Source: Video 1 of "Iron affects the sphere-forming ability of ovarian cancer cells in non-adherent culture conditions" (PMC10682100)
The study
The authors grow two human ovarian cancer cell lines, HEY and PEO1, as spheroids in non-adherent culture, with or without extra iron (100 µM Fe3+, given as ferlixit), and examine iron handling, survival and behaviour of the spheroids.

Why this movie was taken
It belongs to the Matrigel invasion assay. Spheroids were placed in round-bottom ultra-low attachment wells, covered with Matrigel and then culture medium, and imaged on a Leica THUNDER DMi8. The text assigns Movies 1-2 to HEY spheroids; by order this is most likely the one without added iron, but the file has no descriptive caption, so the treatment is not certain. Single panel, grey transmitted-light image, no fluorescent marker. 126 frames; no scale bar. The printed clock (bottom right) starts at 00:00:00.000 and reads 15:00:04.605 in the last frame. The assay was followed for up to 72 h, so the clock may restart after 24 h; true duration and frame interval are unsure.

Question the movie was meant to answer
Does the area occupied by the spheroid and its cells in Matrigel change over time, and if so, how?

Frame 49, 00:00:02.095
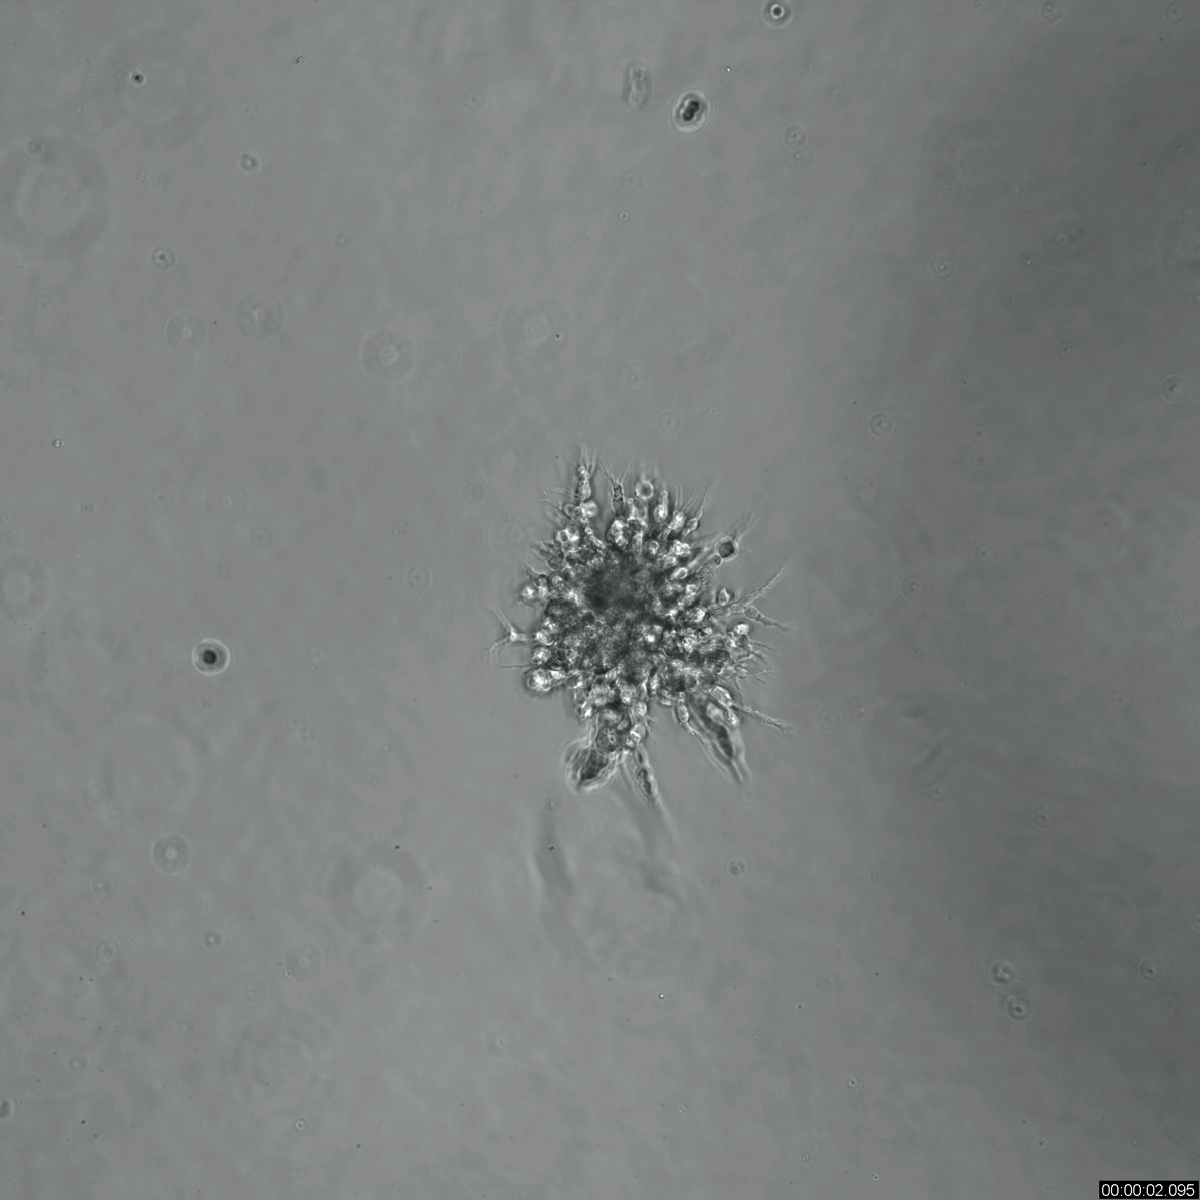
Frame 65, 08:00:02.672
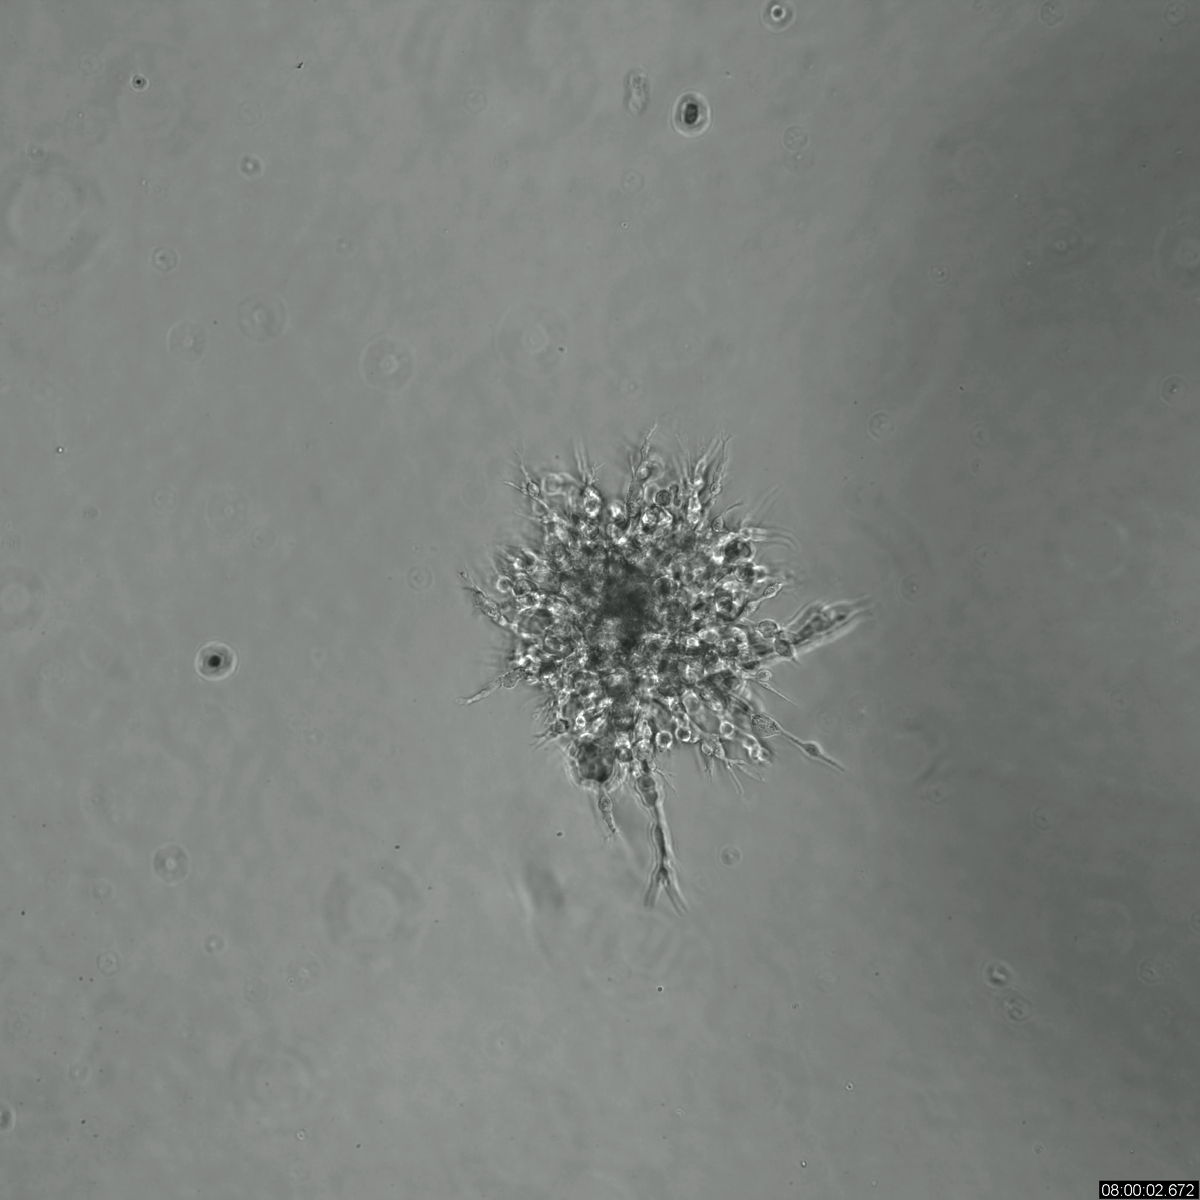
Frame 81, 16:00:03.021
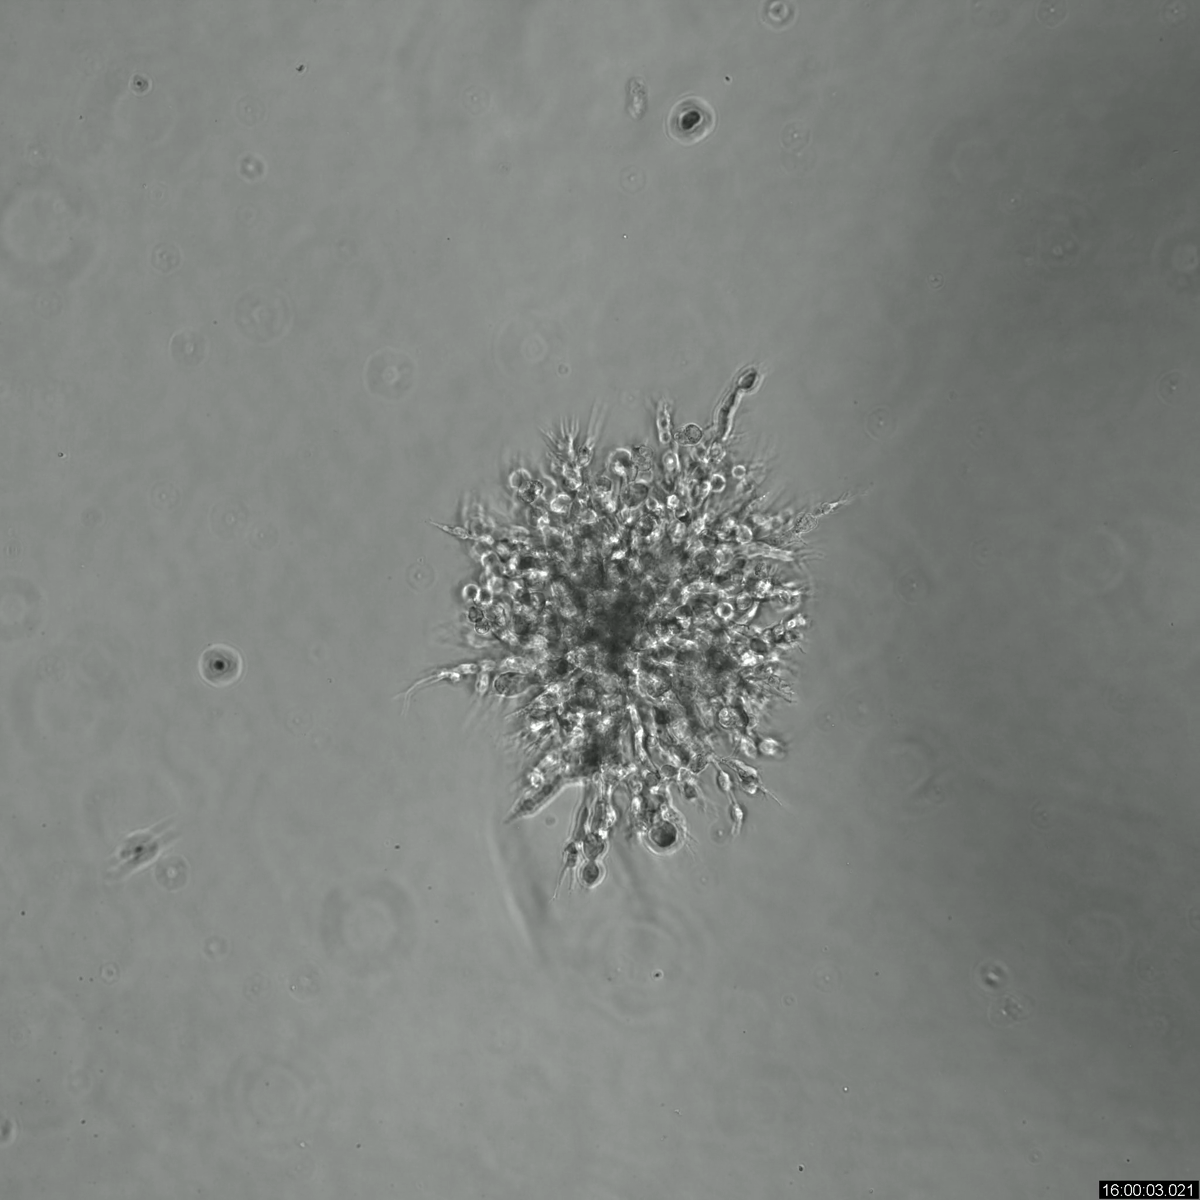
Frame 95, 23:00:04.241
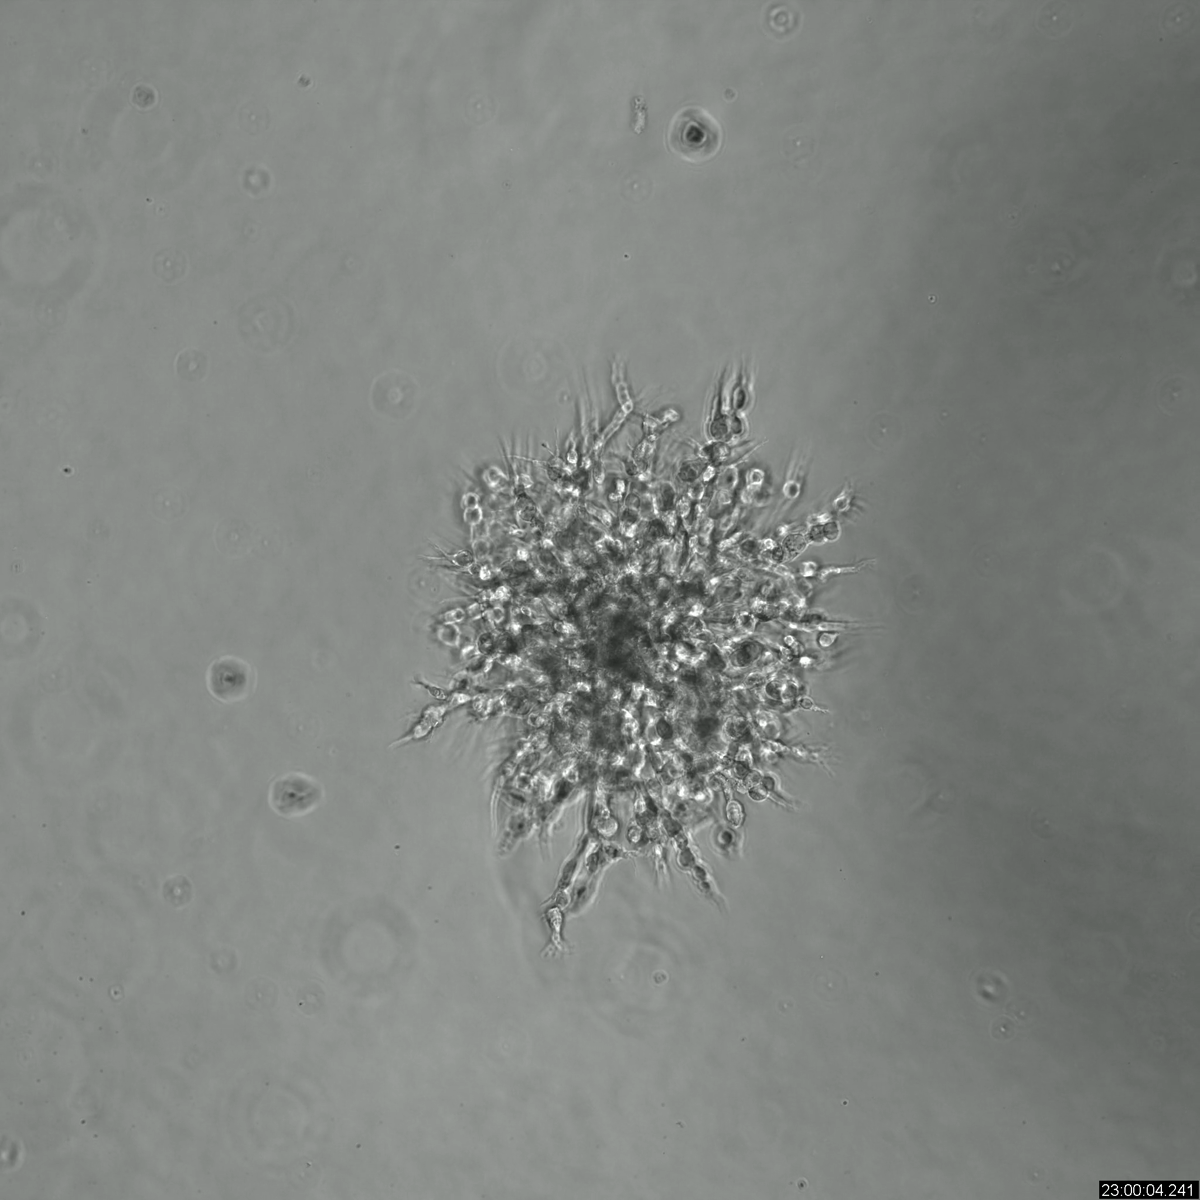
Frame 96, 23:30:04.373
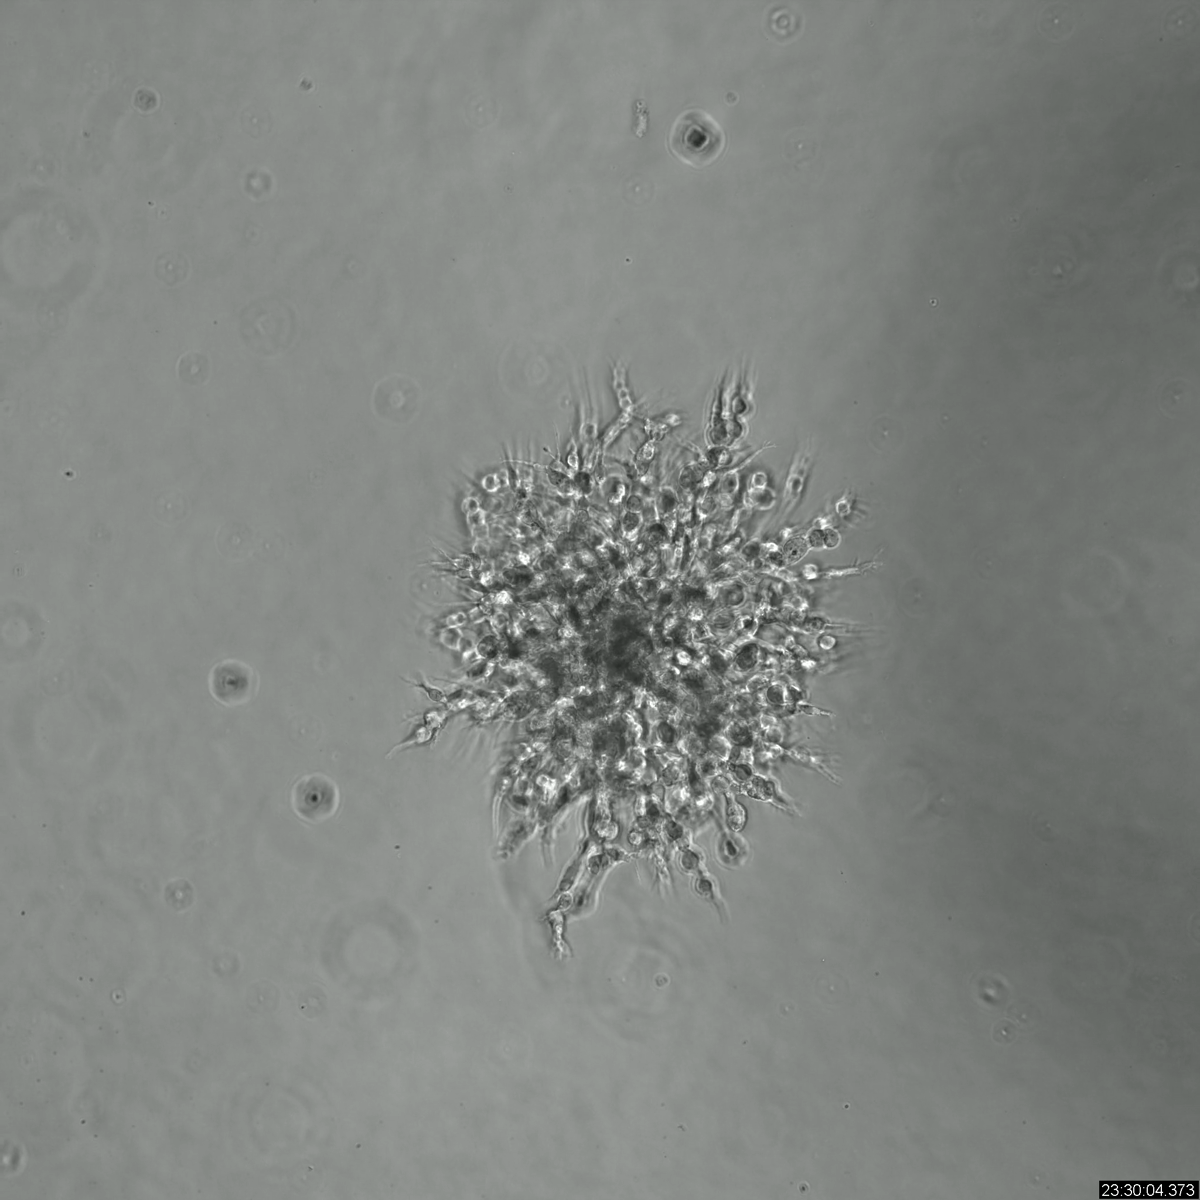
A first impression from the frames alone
Gel appears to be drawn toward the spheroid, and the movement grows late. Seen: the left lone cell is nearly stationary for the first day, creeps inward on the second, and moves clearly faster toward the rim after about frame 97. Gel specks also converge once the shared downward drift is removed. The acceleration accompanies a larger rim bearing many radial strands, as expected if pull scales with the number of gripping cells. Established: cells contract collagen gels, but Matrigel has a laminin/collagen IV mesh and often relaxes stress viscously. Inference: HEY spheroids load Matrigel over long distances, so the invaded radius understates displacement relative to the gel. Active crawling by the lone cell is an alternative for that cell but not for inert specks.

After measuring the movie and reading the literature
Gel specks drift toward one invading tumour spheroid
In one movie of a HEY ovarian cancer spheroid spreading into Matrigel, 12 of 13 compact moving specks on the second day, and 12 of 18 later, drifted toward it once a shared shift was removed, while only a lone cell sped up late.

A spheroid that invades a gel must grip it, so its rim could pull gel inward as cells move outward. The first reader suspected this in the HEY movie and thought the pull grew late. The tests that would settle the cause are missing: no cell-free well, no recoil after lysis, no contractility block, and no second invading spheroid.

The movement itself is partly confirmed. Against marks that stay put, probably on the plastic, I tracked specks chosen only by image compactness. After removing a shared shift, 13 of 19 went inward in frames 49-97 and 16 of 23 in frames 97-126; among those that moved more than 7 px against the plastic, 12 of 13 and 12 of 18. The inward term is 7.9 px (p=0.010) and 4.1 px (p=0.028) for all, and larger for the moving ones. Day 1 is weak (8 of 12). Hand-picked specks agree, also without the two nearest.

Several results cut against a broad claim. Sets that mix all planes show no convergence, and defocused rings slide up to about 120 px down, so the drift is not one shared shift. A third of moving specks do not go inward late. PEO1 Video 4, which forms no strands, also reads 3.8 px inward in its last third, with poor markers. Video 2 gives at most three usable specks, so it is no real control.

The late acceleration belongs to one lone cell, not to the gel. That cell goes from 0.38 to 1.48 and 1.72 px per frame, while specks rise on the second day and then hold at about 0.21-0.33 with overlapping intervals. The cell stays round without visible protrusions, which suits being carried, but another cell left the spheroid, elongated and returned, so crawling is possible.

Traction near the invasion plane remains the best reading, at about 60%, and it is inferred. I first leaned on decay with distance to exclude an optical zoom. Repeated with image-chosen specks it holds in frames 49-97 but not in 97-126, so I withdraw it as proof. Still plastic marks argue against a zoom of the whole picture, and opposed motion left and right argues against simple sliding; a funnel-like settling of gel is not excluded.

The source paper measures invaded area only. The nearest opened paper, PMC13768457, already shows inward matrix movement around breast cancer spheroids, with onset tied to protrusions. What is left is an ovarian instance, n=1, and a modest caution about reading invaded area as cell advance.

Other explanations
1. Passive gel slumping, swelling or settling (about 25%). For: a large plane-dependent downward shift exists. Against: moving specks left and right go toward each other (7/7 and 3/3 in 49-97; 9/11 and 4/4 in 97-126). A bowl-shaped well could still funnel gel to the centre; untested without a cell-free well.
2. Optical scaling from defocus or the curved meniscus (about 12%, raised after). For: objects defocus over time and uniform scaling fits as well as decay in 97-126. Against: plastic marks do not scale, decay fits better in 49-97.
3. Active crawling as a contributor to cell A's late run (about 45%). For: a second cell left the spheroid, elongated and returned; A moved 48 px inward while specks farther out on its flank moved 13 and 11. Against: A stays round with no visible protrusion. Steep pull near advancing strands is the alternative; no speck lies close enough to tell.
4. Selection or tracking error (about 8%, mostly for effect size). For: the >7 px filter uses displacement, and unfiltered p values are modest. Against: image-only selection gives p=0.010 and 0.028.

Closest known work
PMC13768457 (opened; published 2026, after the source paper) is nearest: MDA-MB-231 spheroids in basement membrane extract in ULA round-bottom wells, matrix landmarks move inward from beyond 500 um, onset tied to local protrusions, n=29 per condition. Same: assay type, readout, direction, delayed onset. Differs: breast cells, main condition includes collagen, z-stacks, many replicates. Left as new: only the ovarian HEY/Matrigel instance, n=1.
PMC7192581 (opened): spheroid contractility from collagen displacement; look-up tables include Matrigel. Differs: collagen, other cells.
PMC7892880 (opened): endometrial spheroids on Matrigel or collagen I; remodelling on collagen attributed to MMPs. Passages read show no Matrigel displacement.
PMC3316584 and PMC6964905 (search abstracts only): 3D traction by beads; mixed collagen-Matrigel forces.

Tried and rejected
Distance decay as proof against optical scaling: withdrawn, because it fails in frames 97-126 with image-chosen specks. Late acceleration of the gel: not shown in specks. Plane-mixed and contrast-ranked tracks: no convergence. Video 2 as a negative control: too few specks. First tracking run printed nothing; another stopped on an error. No speck close to cell A to separate carriage from crawling.

